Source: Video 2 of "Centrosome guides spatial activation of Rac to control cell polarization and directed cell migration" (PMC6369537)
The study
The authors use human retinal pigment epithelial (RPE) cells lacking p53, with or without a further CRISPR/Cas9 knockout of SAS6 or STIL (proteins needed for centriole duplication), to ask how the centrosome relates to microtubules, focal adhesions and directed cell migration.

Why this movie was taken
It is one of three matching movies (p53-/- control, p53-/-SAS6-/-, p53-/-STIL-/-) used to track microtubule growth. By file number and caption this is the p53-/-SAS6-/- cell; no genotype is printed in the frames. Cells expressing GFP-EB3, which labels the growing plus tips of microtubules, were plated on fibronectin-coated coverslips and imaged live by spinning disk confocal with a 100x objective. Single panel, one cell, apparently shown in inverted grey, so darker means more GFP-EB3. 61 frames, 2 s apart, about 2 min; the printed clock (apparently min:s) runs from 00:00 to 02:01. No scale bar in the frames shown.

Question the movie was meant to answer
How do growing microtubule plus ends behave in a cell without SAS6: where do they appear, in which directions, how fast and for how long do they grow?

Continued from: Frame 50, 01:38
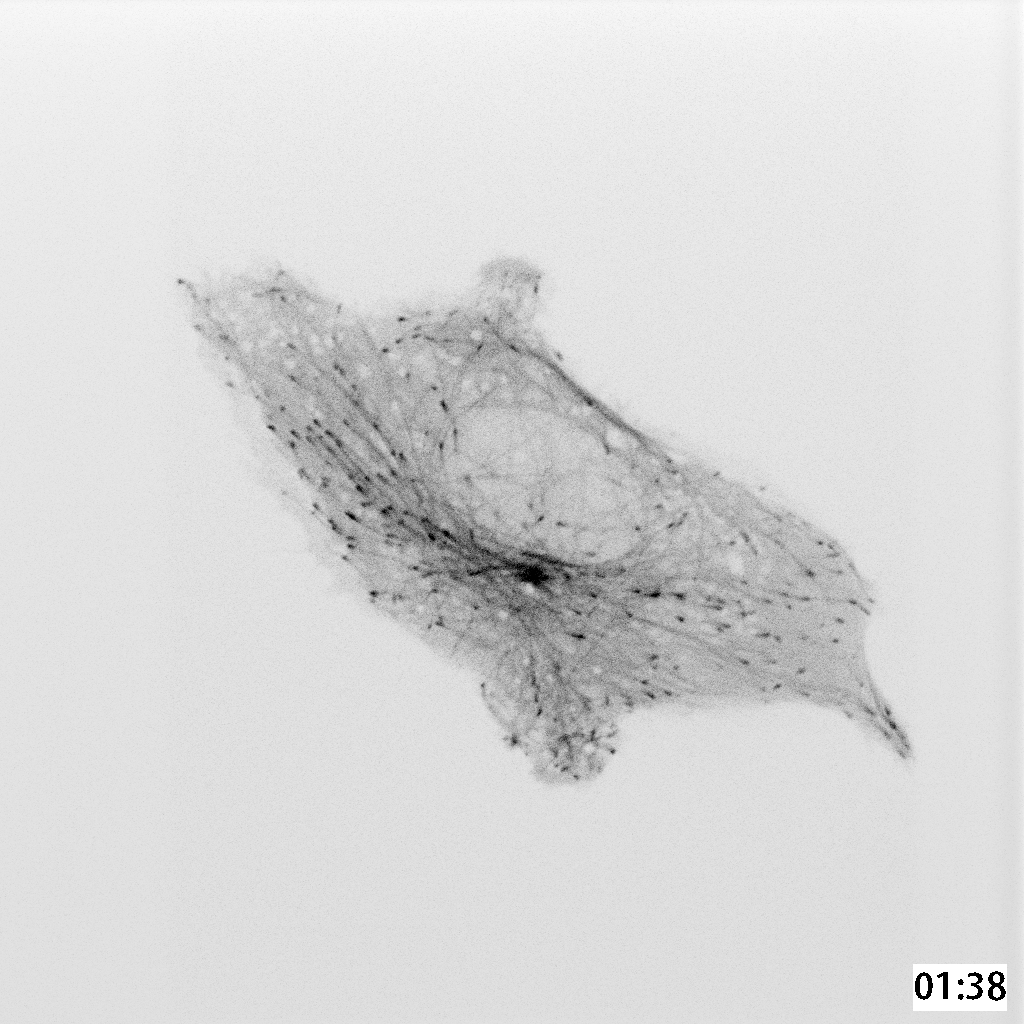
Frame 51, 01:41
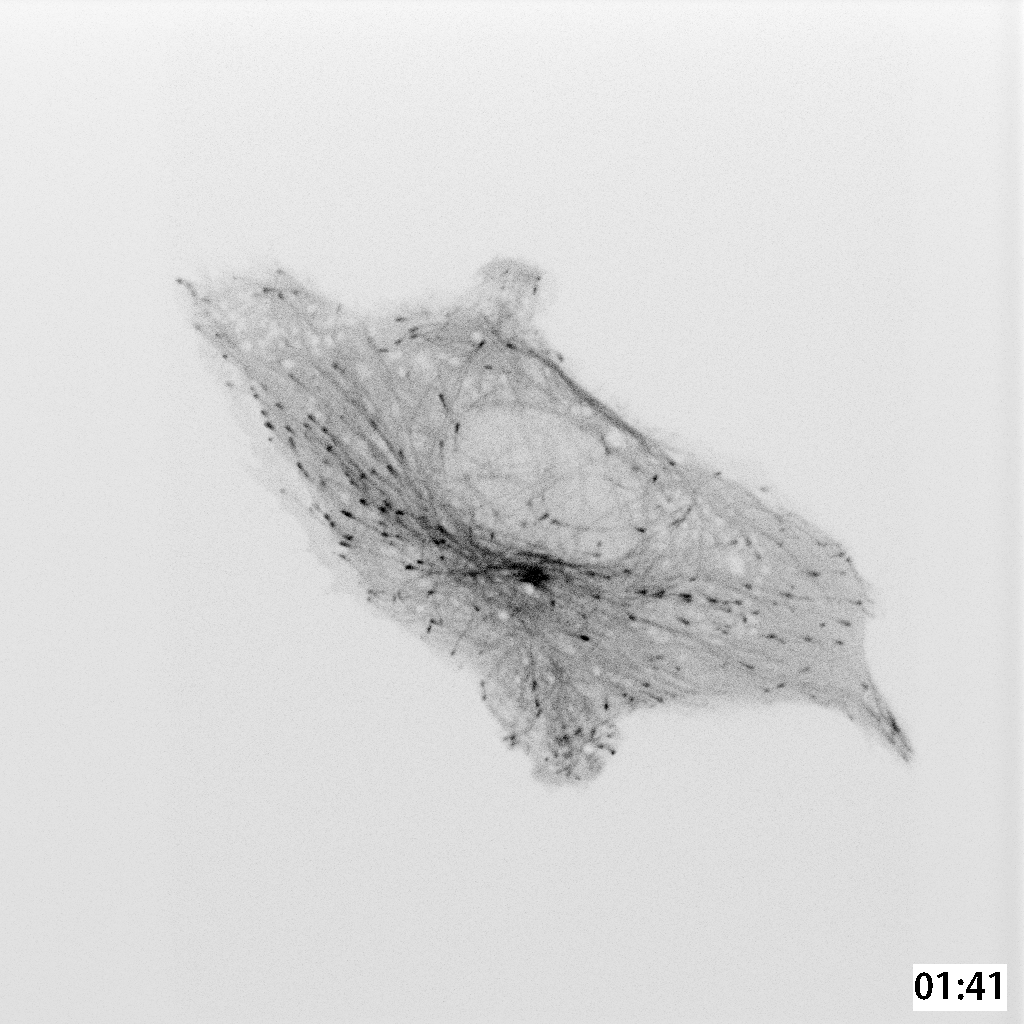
Outward growth continues around the fixed focus while individual plus ends change state at different places. One microtubule now extends toward the nearby lateral margin with a stronger EB3 tip and a faint track leading back toward the focus, so growth in that direction has not stopped as the fan thins. At that margin, another end that was bright has lost most of its EB3 and scarcely advanced, which fits a pause or shrinkage at the cortex.

Toward the opposite end, comets keep their courses: a row of three beside one another and a bright one below the main stream advance in step, covering nearly equal distances, as expected of neighbours growing in the same cytoplasm. Ends on the long side also advance together along parallel tracks.

At the nuclear border, the leading comets heading for the upper protrusion climb as far as those on the main tracks, while one behind them hardly moves. The end bent inward from the concave edge shifts only slightly and looks fainter, so it has probably slowed, though tilting out of the focal plane would look similar.

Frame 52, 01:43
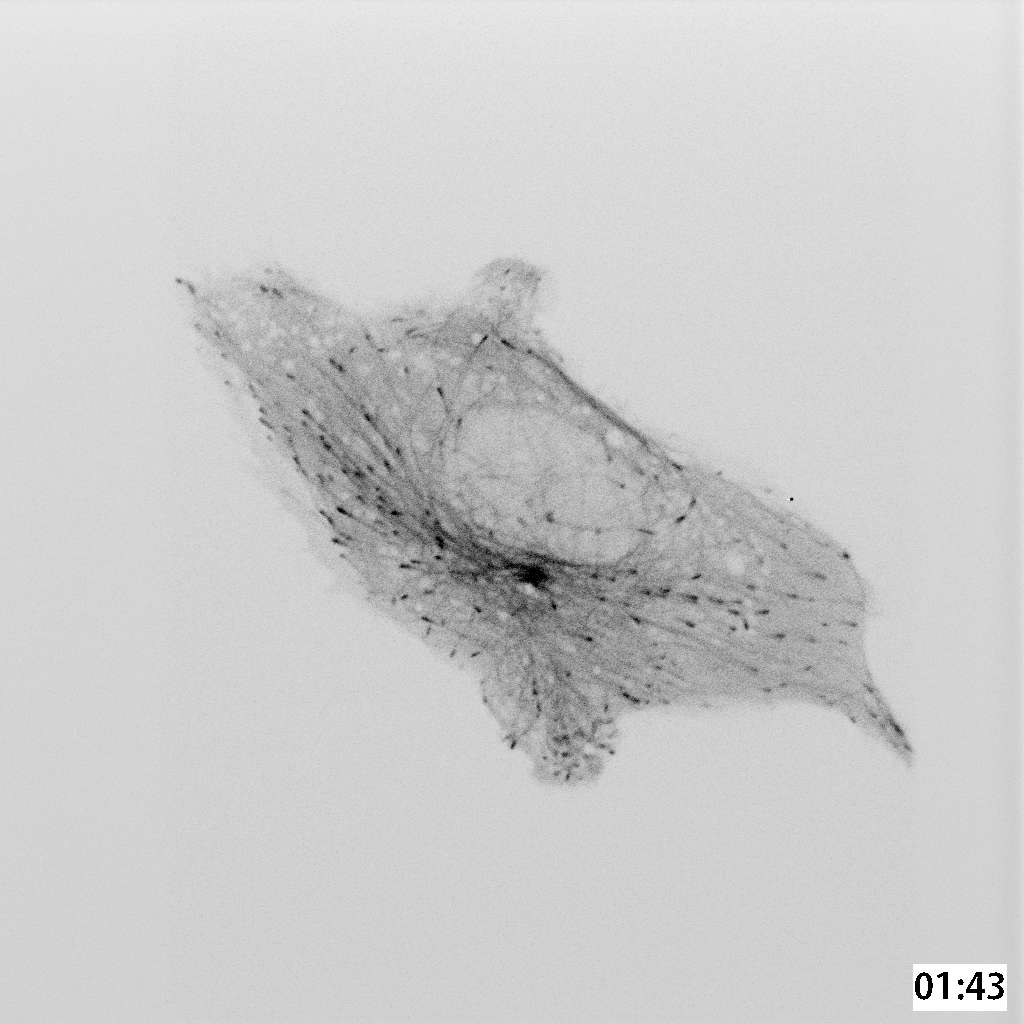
Microtubules on both main tracks add length at a similar pace. The row of three EB3 comets toward the opposite end, and their counterparts on the long side, step by about half to one comet length, and the bright comet below the row again keeps up with them. Just outside the fixed focus, a small comet moves slightly away from it, in keeping with outgrowth, though its start was not seen.

At the base of the upper protrusion, ends approach from two flanks: one climbs past the nucleus while another follows the concave-edge bundle. The two tracks probably guide them to the same site.

Near the opposite-end border of the nucleus, two ends on a curved path that had blurred into a faint streak at 01:41 show distinct comets again, while a nearby spot loses most of its EB3. The first were already distinct three seconds before the dimming, so they recovered rather than started anew, by resuming full growth or by tilting back into focus; the second may have paused or begun to shrink. At the lateral margin, a short streak appears close to the edge without a visible precursor, so regrowth there is possible.

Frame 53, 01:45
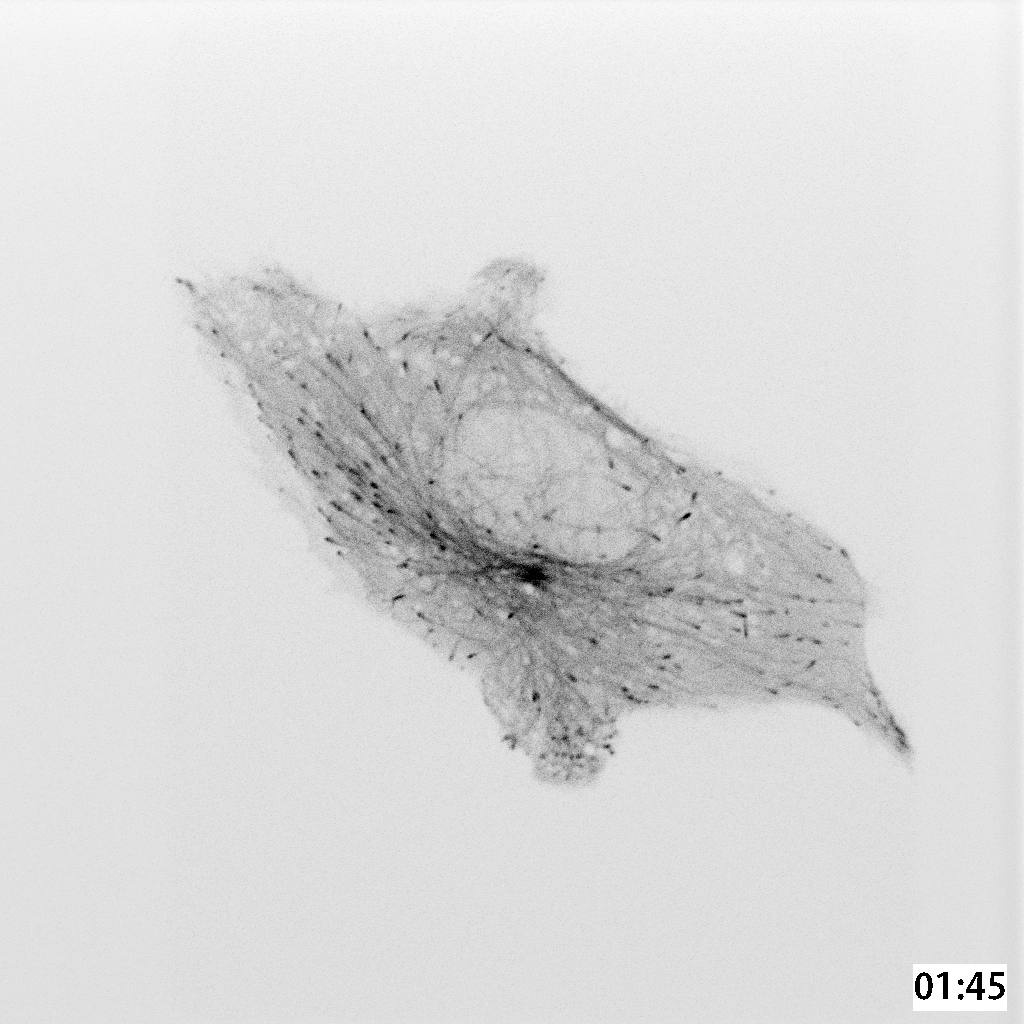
Microtubules near the focus switch state quickly while the main tracks keep elongating. The small EB3 comet just outside the focus is lost, and a bright one pointing toward the lateral margin appears just beyond the vesicle-like spot, too far away to be the same tip. It could be new nucleation, rescue or an end entering focus; a fainter spot also appears on the focus's nuclear side.

The end bent inward from the concave edge regains EB3 and advances over the nuclear border, so it had only slowed or tilted out of the plane. The pair on the curved path near the nucleus also moves on, confirming growth.

At the base of the upper protrusion, the ends from both flanks now nearly meet. The one from the concave-edge bundle loses EB3 and hardly advances, so it is probably pausing, while the one that climbed past the nucleus keeps its comet and grows on. In the lower protrusion, several tips form a row near its end, consistent with a shared cortical barrier. Toward the opposite end, a streak lengthens across the main flow.

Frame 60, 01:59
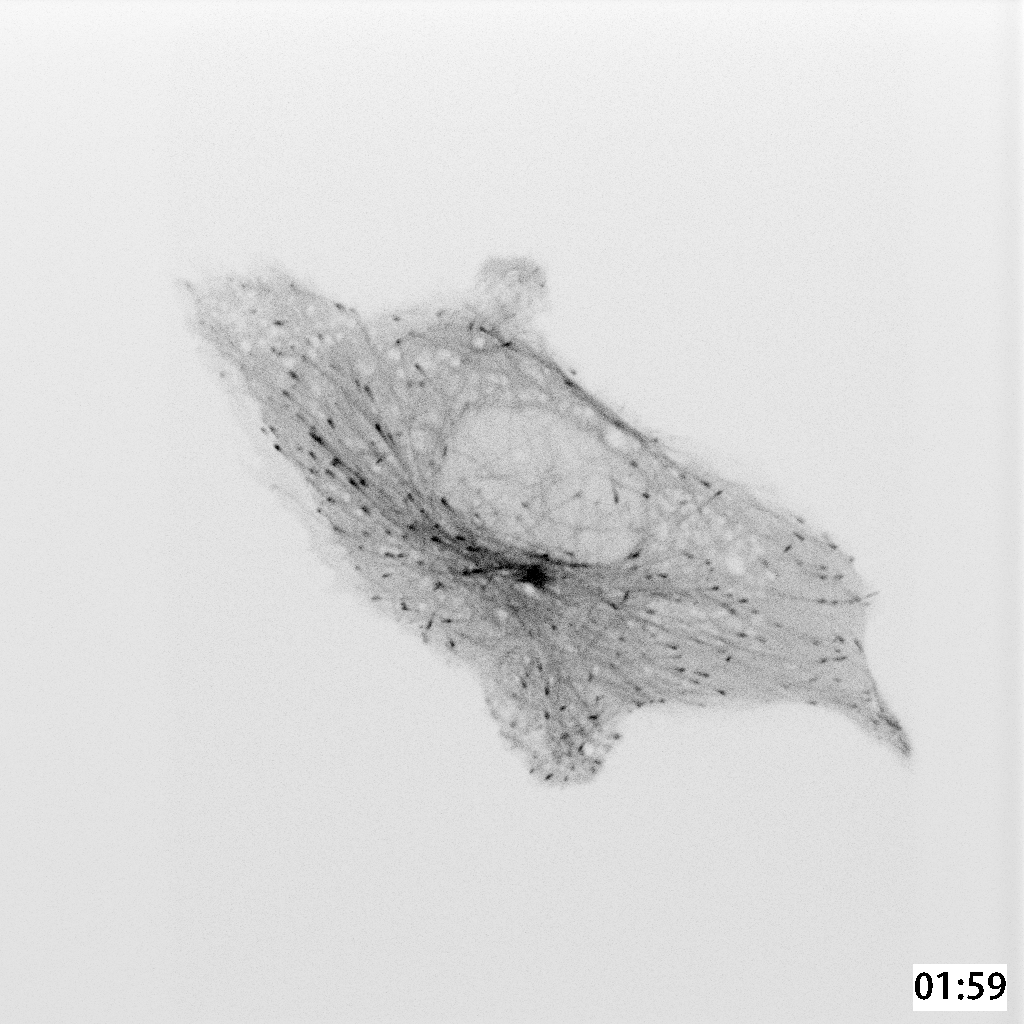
The cell renews outgrowth around the focus, this time most visibly in three directions. Fresh EB3 comets fill the neck of the lower protrusion from about 01:53 and spread through it, replacing the row that had lined up near its end. By 01:59 a dense streak reaches from the focus toward the lateral and long sides, while the nuclear-margin bundle toward the opposite end darkens with comets at its tip. This fits renewed nucleation or rescue around a fixed site, though births remain hidden. Earlier outgrowth now reaches the opposite border, where several tips gather, while the far tapered tip on the long side holds fewer comets.

At the upper protrusion, the end that climbed past the nucleus reaches the meeting point of the two tracks at about 01:47 and then loses its EB3 within some four seconds. The faint track it had left fades next and has largely disappeared by 01:53. Loss of the growing cap followed by loss of the lattice is what shrinkage would look like, although leaving the confocal plane remains possible; the marginal bundle beside it persists.

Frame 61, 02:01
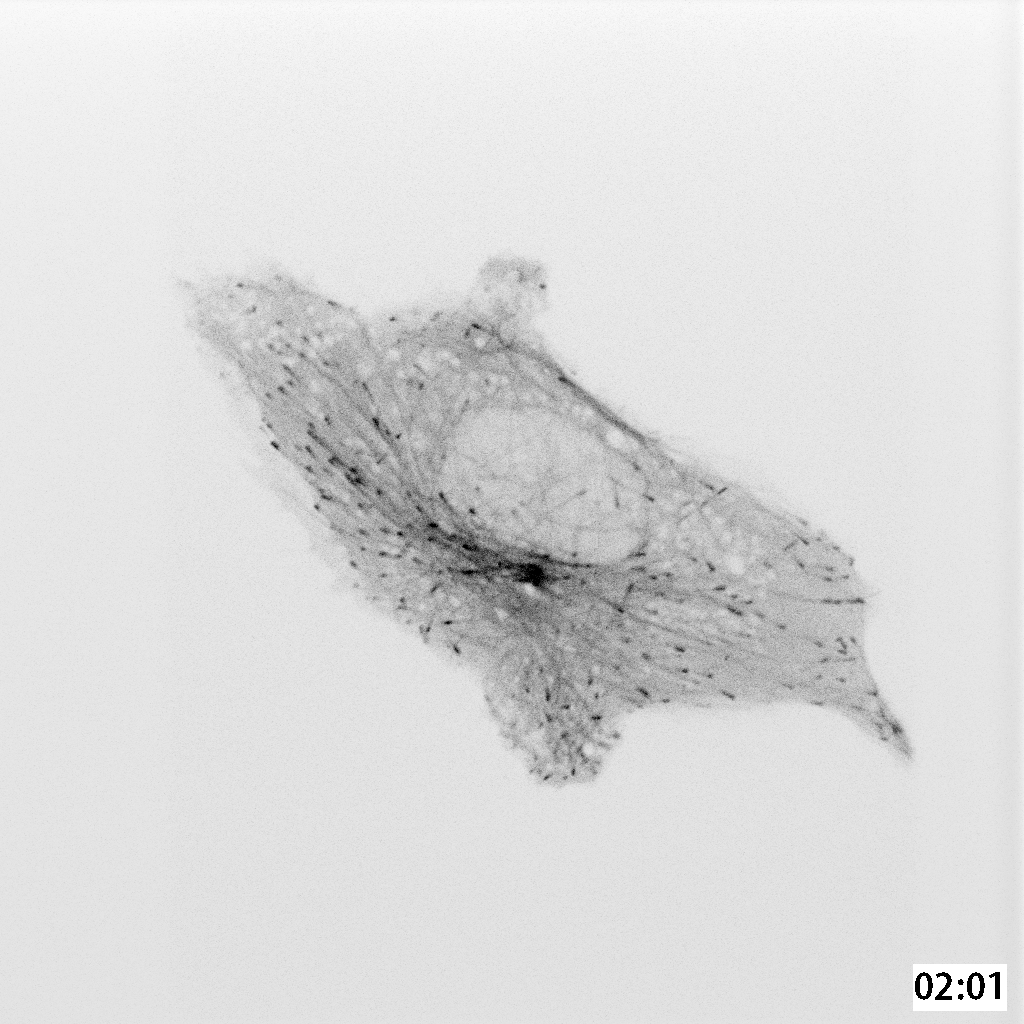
The microtubules keep growing to the end of the movie, though unevenly. The EB3 streak running from the focus toward the lateral and long sides thins behind its bright front, as older lattice there loses EB3, and the front itself shifts only a little, so those ends are probably growing slowly. Elsewhere, comets still step outward along the long side and toward the opposite end, and one reaches farther toward the nearby lateral margin.

The exceptions to this pattern also persist. A crosswise end beyond the focus takes a full step toward the nucleus, and a comet creeps along the concave edge toward the upper protrusion. The end that bent inward from the concave edge at about 01:32 is still growing over the nucleus nearly 30 seconds later. A distinct spot also appears near the nucleus's long-side border as another fades, too briefly to call nucleation.

Over two minutes, this cell sustains a polarised array around one fixed focus. If it lacks centrioles as captioned, they are not required for that organisation, but EB3 leaves the focus's identity, and most microtubule births, unresolved.

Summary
Microtubules grow by adding tubulin at their plus ends, and GFP-EB3 marks those ends only while they grow. From 00:00 to 02:01 this cell renews its network while its outline hardly changes. Outgrowth is polarised around a dense perinuclear focus that holds its place and whose core grows denser, by about 8% by 00:38 and 14% by the end, while the cell's mean signal changes by only about 3%. On top of a continuous supply, output rises in pulses: toward the nearby lateral margin at about 00:24, the opposite end at 00:36, the lower protrusion at 01:02-01:10, and both the long side and the opposite end around 01:34. The long side is supplied throughout, probably along older microtubules that act as tracks.

A minority departs from this pattern. A crosswise end grows steadily toward the nucleus from 00:36 to 01:10, and comets travel both ways along the concave edge, passing each other as early as 00:09-00:11. At the periphery some ends lose EB3, so they stop growing or leave focus; at the upper protrusion one end loses EB3 and its track then vanishes by 01:53. By 02:01 fewer filaments cross the nucleus and the upper protrusion is sparsely filled, while traffic continues elsewhere.

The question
The movie answers this partly. Direction is clearest: of ends tracked automatically, about 77% grew within 60° of straight outward from the focus and 8% inward. The same tracking gave 86% and 5% in the control cell, which has a sharper radial aster, and 80% and 11% in the STIL-/- cell. Origin is only suggested: relative to the number of ends present, new tracks begin close to the focus at nearly twice the rate seen elsewhere, as around the control cell's centrosome, but most tracks begin elsewhere. The comet that appeared over the nucleus at 00:44 and the spot beside the concave-edge vesicle that split into diverging comets at 01:02-01:10 are the best candidates for other sites, yet nucleation, rescue and entry into focus look alike. Ends typically step about half a comet length in 2 s, roughly 0.25% of the cell's length per second; without a scale bar that gives no absolute speed. If the three movies share a magnification, this is about 90% of the control cell's pace and faster than the STIL-/- cell's. Tracks lasting at least 6 s had a median of 10 s, a lower limit because tracks break when ends cross, and single ends were followed for more than 30 s. One cell per genotype cannot show what SAS6 loss changes.

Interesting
1. A single, fixed focus organises growth in a cell captioned as unable to duplicate centrioles. Other RPE1 cells without centrioles can gather pericentriolar material into one compact organising centre, and the Golgi can also take over; EB1 and EB3 were not enriched in such centres themselves [PMC9307276], so EB3 here probably reports crowded ends and lattice. A centriole that remains is not excluded. I am confident that the focus persists, but not of its identity. Staining the same cell for centrin, pericentrin and GM130, then following regrowth after nocodazole washout, would distinguish these.

2. Filaments over the nucleus thin and its border sharpens, and EB3 spots detected there fall by nearly half, while the lower protrusion and the opposite border keep theirs. The cell may be losing microtubules there or responding to light, but fine detail across the whole cell also softens, so a drifting focal plane is at least as likely. Confidence is low. Z-stacks with a tubulin marker, at lower light dose, would test this.

3. The concave-edge bundle carries comets in opposite directions, mostly toward the upper protrusion along its nearer part, and outlasts individual growth events. It probably contains stable microtubules of mixed polarity, perhaps held by cortical actin or adhesions. Confidence in mixed polarity is high; in what holds it, low. Staining for acetylated tubulin, actin and paxillin, plus laser cutting to read polarity, would test it.

